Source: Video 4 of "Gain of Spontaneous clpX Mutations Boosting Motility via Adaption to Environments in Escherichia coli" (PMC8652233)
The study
The authors grow a weakly motile Escherichia coli K-12 strain (CY598, NCM3722 with a repaired fliC) on soft agar, isolate variants from the swimming zones, sequence their genomes, and test what a point mutation in clpX (G232T, giving ClpX V78F), a subunit of the ClpXP protease, does to the cells.

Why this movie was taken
It is part of an allele-swap test. By the order of citation in the text it shows strain CY1102, which is CY598 with its wild-type clpX replaced by the G232T allele; the file carries no strain label. Cells from early exponential phase swim in liquid medium in a 15–20 µm deep channel under a cover glass, filmed with a 10× phase-contrast objective at 10.06 frames per second. Single panel: tracking-software output on a darkened background, with dots for detected targets and lines for their paths; rainbow line colours stand for tracking time, not a fluorescent marker. No clock is printed. Scale bar 100 µm.

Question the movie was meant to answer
How do single cells carrying this clpX allele move in liquid?

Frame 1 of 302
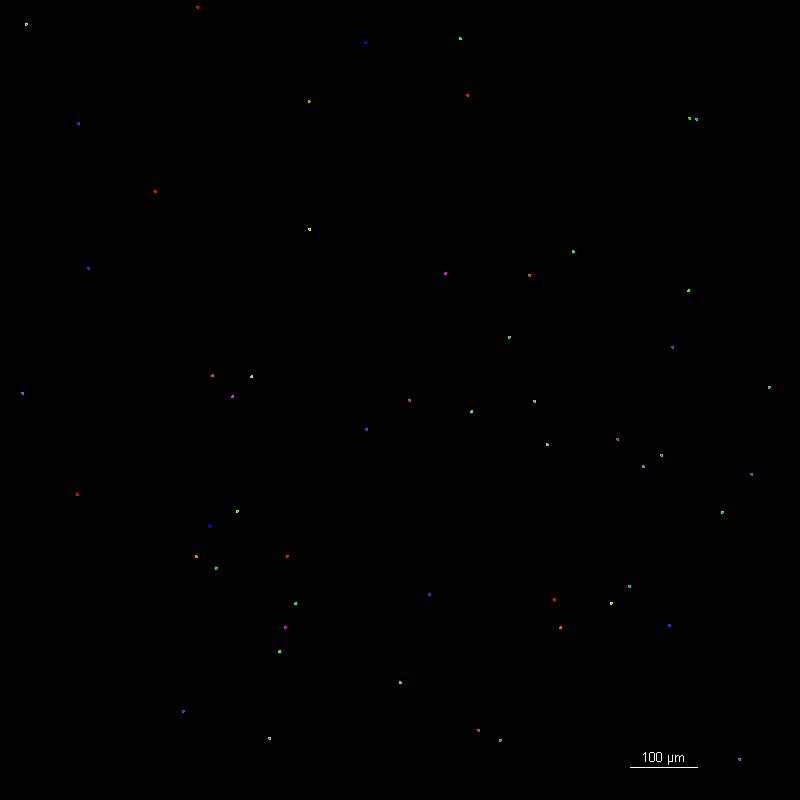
The system is a sparse population of E. coli, each cell a rod about 2 µm long that can swim if it has built flagella. In E. coli generally, rotary motors driven by proton flow turn helical filaments. Counter-clockwise rotation bundles them and drives a run, while a switch to clockwise in one or more motors causes a tumble that reorients the cell.

Building this machinery is costly and is controlled by the master regulator FlhD4C2, which turns on the genes for the basal body and for FliA, the sigma factor needed for flagellin (FliC). Work in enteric bacteria shows that ClpXP degrades FlhD4C2: ClpX unfolds it using ATP and feeds it to ClpP. If V78F weakens ClpX's handling of this substrate, FlhD4C2 should accumulate and more cells should become flagellated. That is the hypothesis, and the movie can test only its motile outcome, not protein levels.

About 50 detected cells are scattered across a field just over 1 mm wide, mostly well separated, so each should be able to move with few encounters. No cell has a path yet, so swimmers cannot be told from cells drifting by Brownian motion. The shallow channel keeps cells near glass, where flagellated cells often curve.

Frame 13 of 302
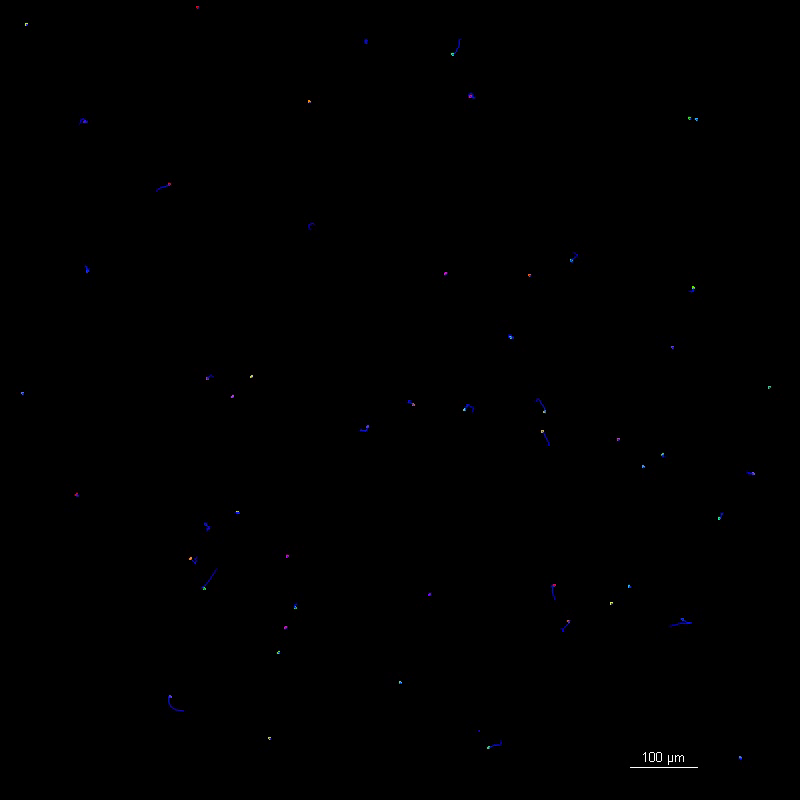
Part of the population is actively swimming, so these cells have working flagella and enough proton-motive force to turn them. In about 1.2 s, several cells run 20–35 µm, or roughly 15–30 µm/s, a normal E. coli swimming speed. Brownian motion would carry a cell this size only about 1 µm in that time, so flagellar thrust must drive these paths.

Some runs are nearly straight and others arc, probably because nearby glass drags on the counter-rotating body and bundle. A few cells kink sharply; one crosses its neighbourhood and then doubles back, as expected if a motor switched clockwise and caused a tumble, although the flagella are not resolved.

Roughly half the cells have barely moved. They may lack flagella, be stuck to the glass, or have paused motors; so short a window cannot separate these. Such a mixed population fits uneven flagellar gene expression, but crediting the clpX allele requires the parent strain for comparison.

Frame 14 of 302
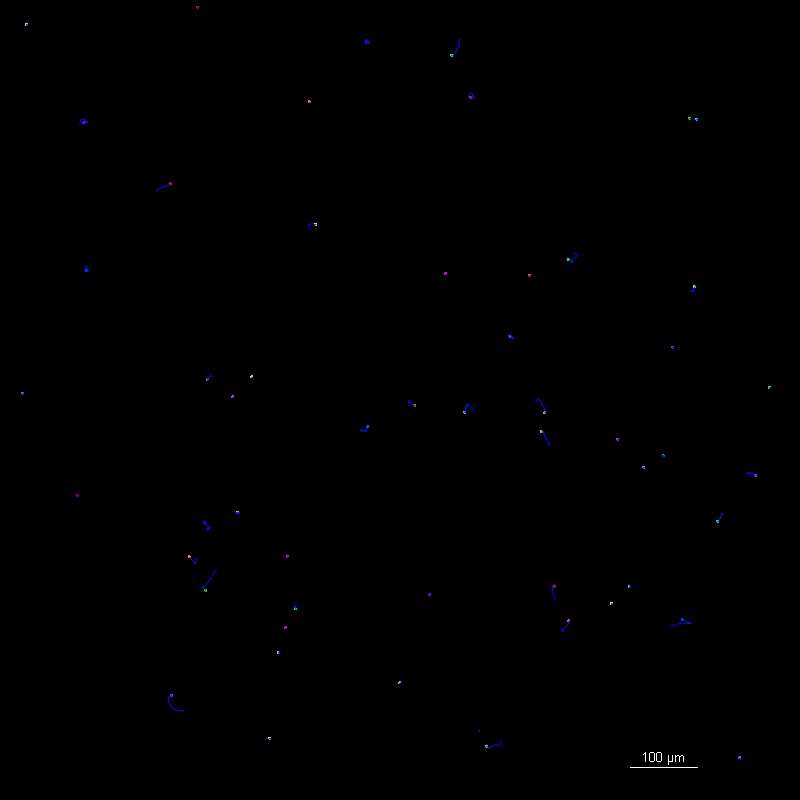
The swimmers are still running, and almost nothing else has changed in the 0.1 s since the last frame. Where a step can be measured, the faster cells have moved about 2 to 4 µm further along their existing headings, which fits the earlier speeds given a position error of about 1 µm. At this scale viscosity overwhelms inertia, so a bacterium stops almost instantly when its thrust stops. Each continued step therefore means the motors were turning during this interval.

No new sharp turn is clear. In wild-type E. coli, tumbles last about 0.1 s and runs about 1 s, so most swimmers should be caught mid-run. Two cells near mid-field are heading roughly toward each other, still nearly 30 µm apart, probably too far for their flows to matter.

The cells that had barely moved remain in place, but so brief a step cannot distinguish non-flagellated cells from stuck or paused ones.

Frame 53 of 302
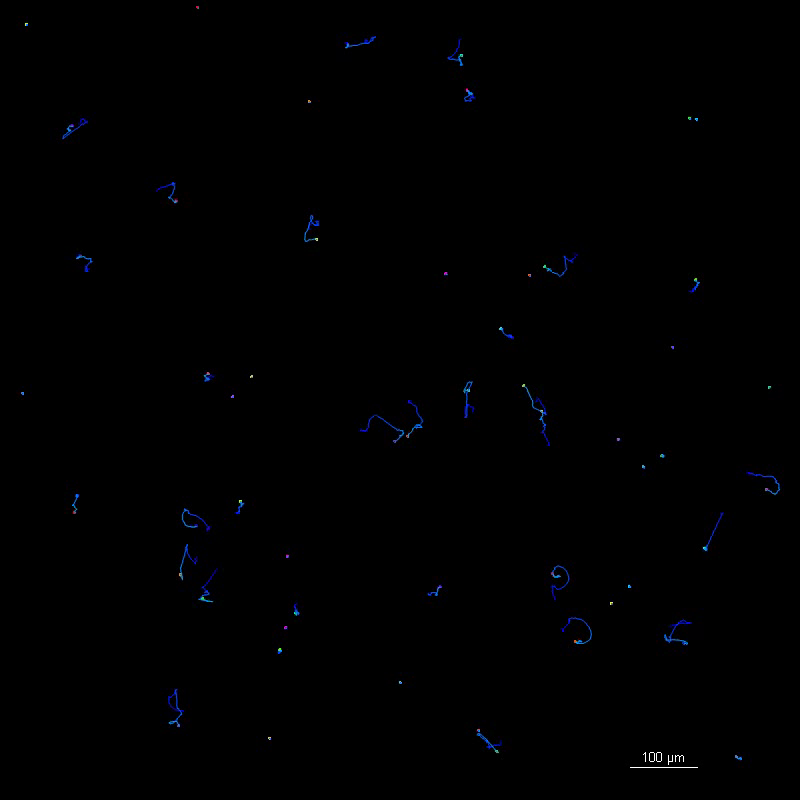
The swimming cells are alternating runs with reorientations. Over 3.9 s about two dozen paths lengthen and many bend sharply or double back, leaving most cells only tens of µm from where they started; clockwise motor switching is the likely cause.

Two neighbours instead trace smooth arcs of roughly 14 and 19 µm radius in opposite senses. Glass drag turns E. coli one way at each wall, so they may be swimming along opposite faces of the channel.

One straight run at 25–35 µm/s stops within about 1.5 s and the cell then stays put for over 2 s, too long for an ordinary tumble, so it probably snagged on glass or its motors stalled. The two converging cells also slow, about 15 µm apart, before one path heads away.

Several quiet cells have now set off, so they had working flagella all along. About 20 targets stay within a µm or so, less than the 2–3 µm expected from free diffusion, so many are probably stuck cells or fixed particles and cannot be counted as non-flagellated.

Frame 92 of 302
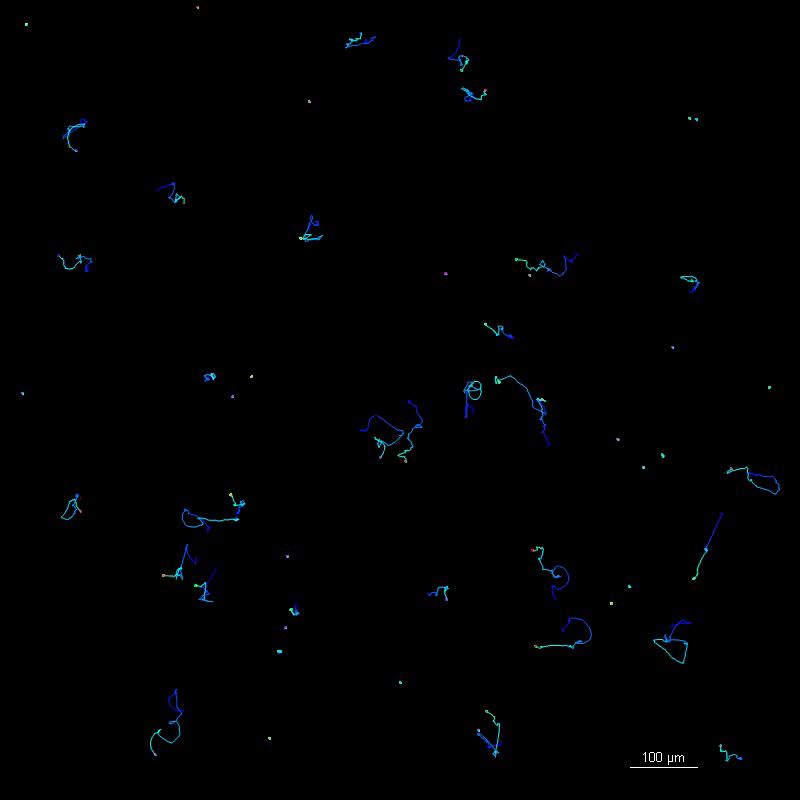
The swimmers keep re-aiming themselves faster than they gain ground, as expected of run-and-tumble motility. One cell draws a near-triangle, with legs of about 30 and 55 µm joined at sharp corners, and turns back toward its earlier track.

The straight runner that halted starts again mid-interval, covering another 50 µm at about 20 µm/s. Its flagella and proton-motive force were therefore intact, and it had probably snagged on glass for 3 to 4 s before breaking free.

Another cell closes a smooth loop of 10–13 µm radius in 2 to 3 s, presumably held near a wall without a clear tumble. One of the earlier arcing cells now runs nearly 60 µm almost straight, so it has probably left the glass. Of the two converging cells, one is now about 70 µm away while the other keeps turning within about 20 µm, close to where they approached, so they did not stick together.

A few cells stay active within 15–20 µm, perhaps from frequent tumbling or weak thrust. The roughly 20 fixed targets still have not moved after 9 s, which strengthens the case for attached cells or particles.

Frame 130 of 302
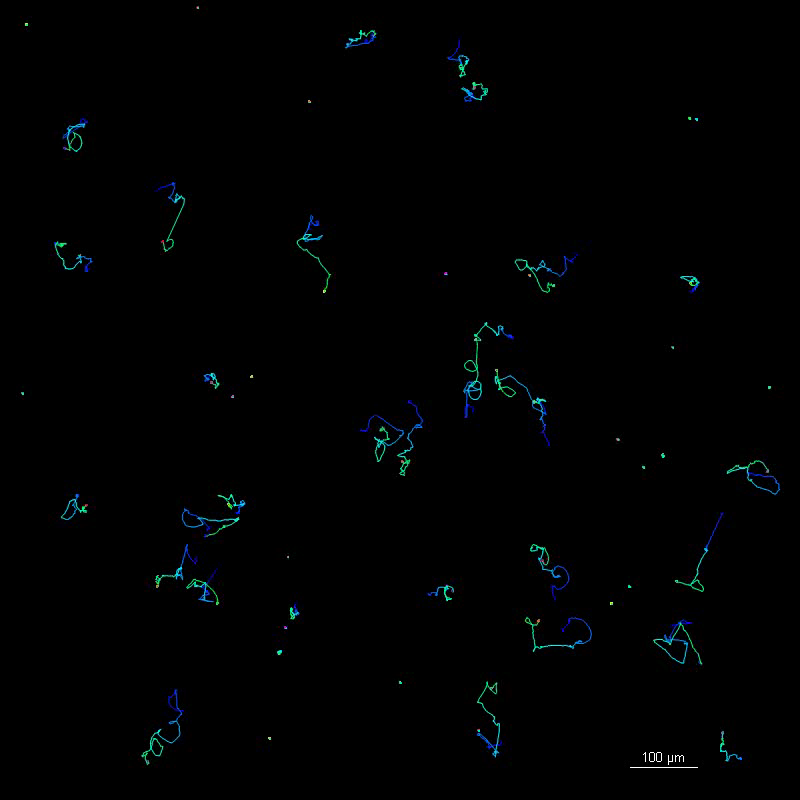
The swimmers still have working motors after 13 s, and their curved runs now suggest repeated dealings with the glass. The looping cell leaves its first circle, closes a tighter loop of about 8 µm radius, then runs roughly 50 µm to within a few µm of a neighbour. Whether they touch is unresolved. Several other cells also draw small loops, probably from drag near a wall.

The cell that had snagged slows again after its second run, then swings through a tight turn and leaves on a new heading, consistent with repeated, reversible surface contact. The triangle-tracing cell adds a run of about 60 µm across its old path. Another cell disappears from detection for about 1.4 s and reappears nearly 60 µm away; it probably swam out of focus, and the straight line joining the two places is the tracker's link, so neither that run's shape nor its speed was seen.

A handful of cells remain active but confined. No previously fixed target clearly starts swimming, so the immobile group looks stable at this timescale; genotype still needs the parent comparison.

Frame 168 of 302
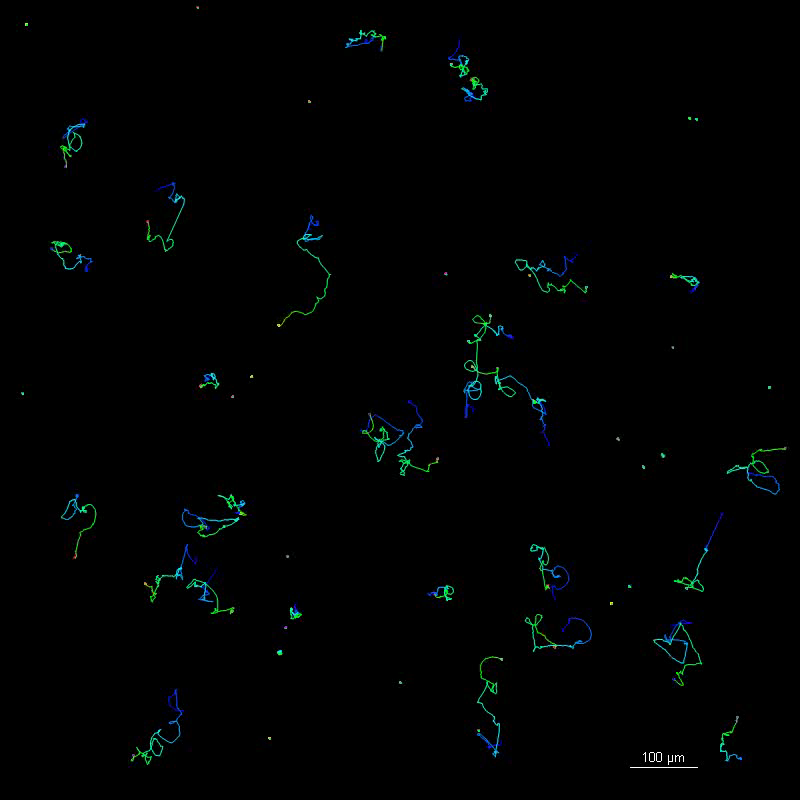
Individual cells are switching between halting and travelling. The clearest case is one of the mid-field swimmers: it holds within a few µm for about 2 s, then crosses some 40 µm in roughly 1.6 s. The hold is too long for one ordinary tumble. It was probably snagged on the glass, though a cluster of tumbles could look similar, and its rapid departure argues against lost thrust.

Two earlier swimmers have halted for longer. One of the two cells whose paths met, with identities possibly swapped there, runs on while the other has kept within about 2 µm for over 3 s, close to the meeting place. One of the earlier converging pair has also come to rest and held for about 4 s. Both are probably caught on the glass; stalled motors are possible.

Two other cells travel some 80 µm along gently bending paths, averaging 20–25 µm/s, so long runs persist between reorientations. At the field's edge another closes a small loop and then runs almost straight, as if released from a wall.

A few cells still wander within 15–20 µm after almost 17 s. The fixed targets remain fixed, but swimmers can evidently join them.

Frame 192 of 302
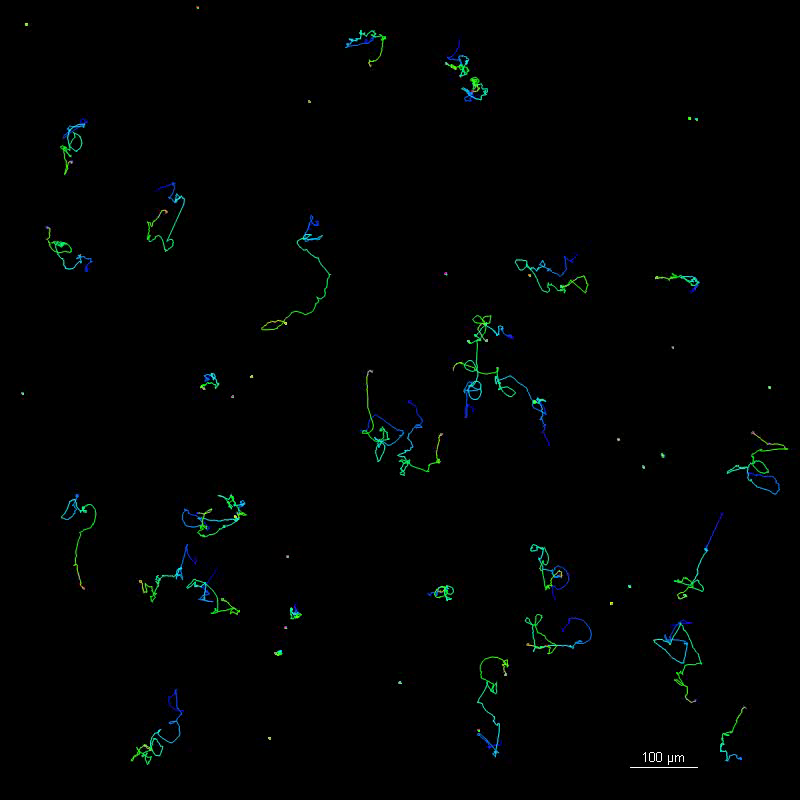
The swimmers are still powering full-speed runs, and they reorient in several different ways. One mid-field cell runs about 60 µm almost straight in 2 s, near 30 µm/s, then turns sharply within the last 0.4 s. So abrupt a turn after a steady run fits clockwise motor switching better than wall drag. Its neighbour holds its position for about 1 s, then runs some 35 µm at a similar speed, so its proton-motive force was not limiting. It had probably snagged briefly or tumbled repeatedly.

Two cells nearly reverse: one through a narrow, rounded hairpin, the other at a sharp corner near the field's edge. Wild-type E. coli tumbles average only about 60–70°, although cells can occasionally back up by re-forming the bundle at the opposite pole. Here glass contact or successive tumbles are equally possible, since neither body orientation nor flagella can be seen.

The cell that had held for 2 s and then run passes across the looping cell's old circle, pauses briefly and leaves along an open arc, while the looping cell itself keeps turning tightly near the place where two paths met. The confined cells gain little ground; the two halted swimmers and the fixed targets do not move.

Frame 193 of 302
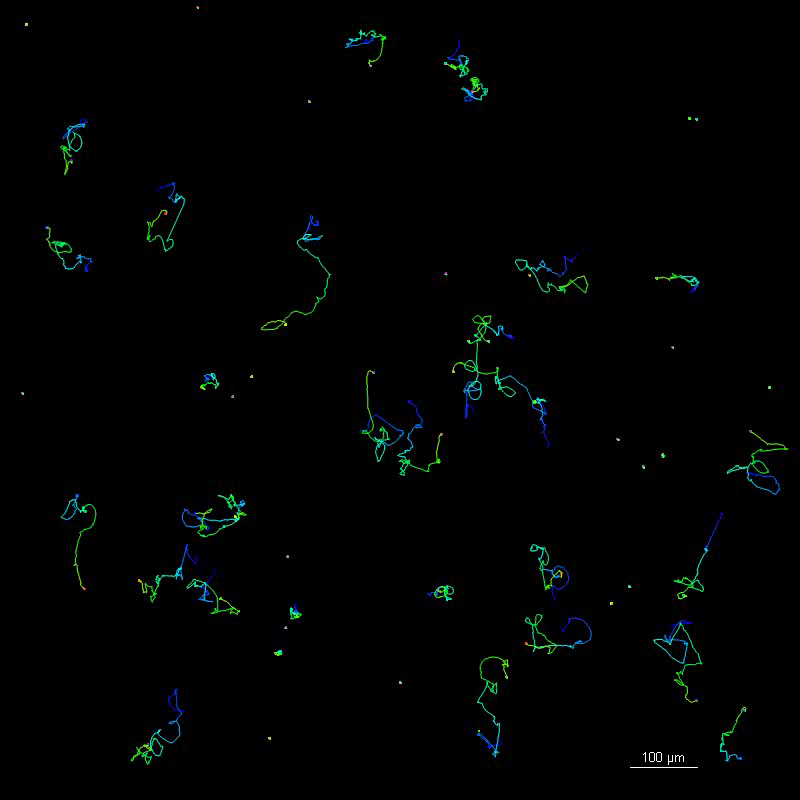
The swimmers remain powered, and little else can be resolved in this 0.1 s step. The mid-field cell that had just turned sharply moves about 3 µm further along its new heading, now more than 90° from its old run. At roughly 30 µm/s, it shows no detectable loss of speed, as expected if its flagellar bundle has re-formed after a tumble. One step is only a few times the position error, though, so a tight swing against the glass is still possible.

The cell on the open arc adds about 2 µm to it, and the near-reversing cell at the field's edge advances a few µm beyond its corner, so both motors and thrust persist after their changes of direction.

The confined cells, halted swimmers and fixed targets show no displacement beyond tracking jitter, so this interval adds nothing on whether they lack flagella or are stuck.

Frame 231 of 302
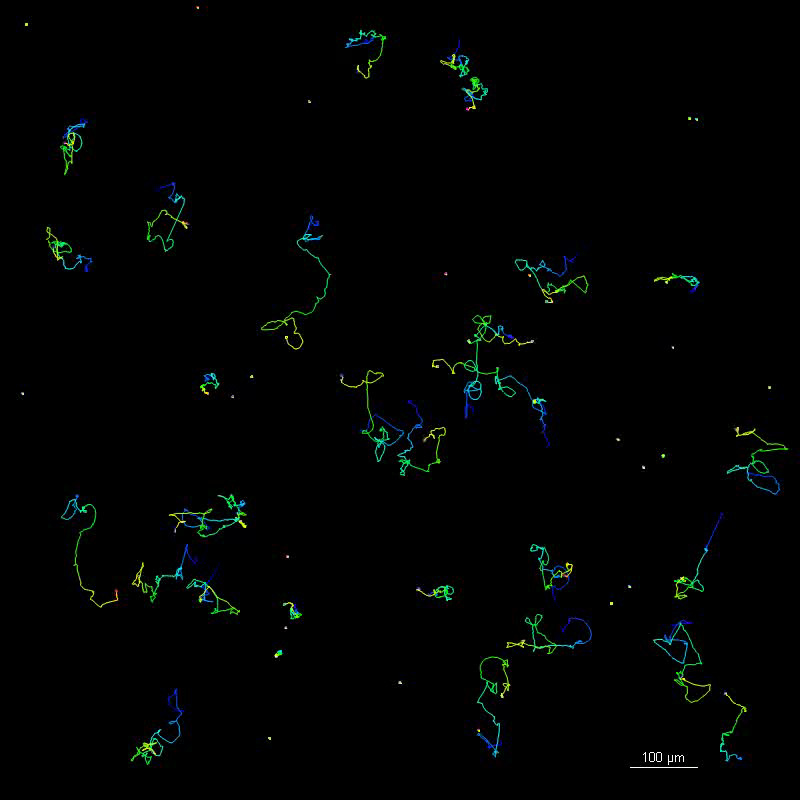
The swimmers are still spending thrust mainly on changing direction, and this interval weakens one earlier reading. The mid-field cell whose sharp turn I attributed to motor switching slows, then closes a loop about 20 µm across in under 2 s, crosses its old run and leaves along an arc. Wall drag now explains that turn at least as well, though a tumble followed by wall swimming would look the same.

Two others curve smoothly: one curls into a hook of about 10 µm radius, and the triangle-tracing cell arcs back to its own track. By contrast, the long-running cell near the field's edge makes two abrupt corners while averaging about 20 µm/s, which looks more like tumbling.

One previously local cell runs some 35 µm out of its tangle, so frequent reorientation or glass contact, rather than weak thrust, probably kept it there. The fixed targets remain fixed at 23 s.

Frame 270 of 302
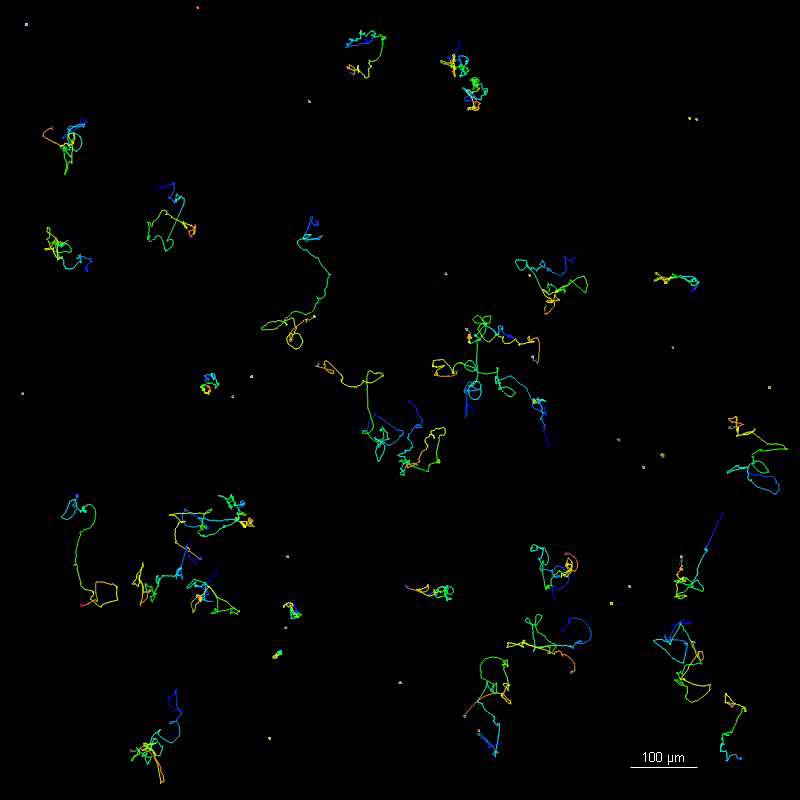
Active thrust and turning persist together, so the swimmers cover long paths but often return near where they started. One cell near the field's lower edge leaves its tangle, runs about 45 µm, then comes back close beside its outward track. Re-forming the flagellar bundle at the opposite pole could do this, as could a large-angle tumble or a tight turn against glass.

I attributed the long-runner's two corners to tumbling. It now closes a many-sided loop about 30 µm across, every corner bending the same way, and then leaves. Tumbles alone should turn it randomly left or right, so steady wall drag probably contributes.

The cell that halted where two paths met starts moving again after nearly 10 s in place, working back and forth over about 16 µm, farther than free diffusion would carry it in 4 s. It had probably been held on the glass with its motors intact. A mid-field cell stays local for about 2 s, then runs some 25–30 µm in about 1 s, another sign of powered motors behind a pause. The other halted swimmer has not restarted, and the fixed targets remain fixed at nearly 27 s and still cannot be counted as lacking flagella.

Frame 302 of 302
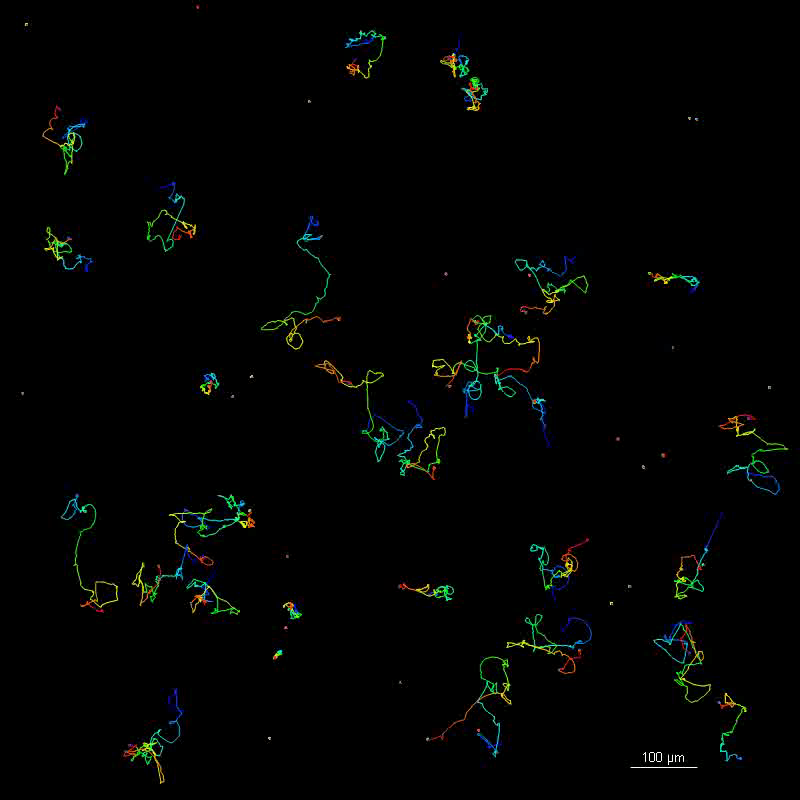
The motile cells still have working flagella at 30 s. One cell in the lower half of the field runs another 60 µm or so at about 20 µm/s. A mid-field cell holds within a few µm for over 1 s, then runs about 50 µm at 25-30 µm/s, so its motors were powered behind the pause. Its neighbour doubles back beside its own track, then nearly stops, perhaps caught on glass. The cell curled in a hook straightens and leaves its loop, probably released from the wall.

At 20 µm/s a steady swimmer would cover some 600 µm in 30 s, yet even the farthest-travelling cells end within about 200 µm of their starts, so turning limits spread more than thrust. The fixed targets never move, and one former swimmer has stayed beside them, halted, for about 17 s. A motionless cell at the end therefore need not lack flagella.

Cells presumed to carry ClpX V78F can therefore build, power and redirect flagella. More FlhD4C2 escaping ClpXP could explain this, but the movie shows neither protein levels nor how the parent swims.

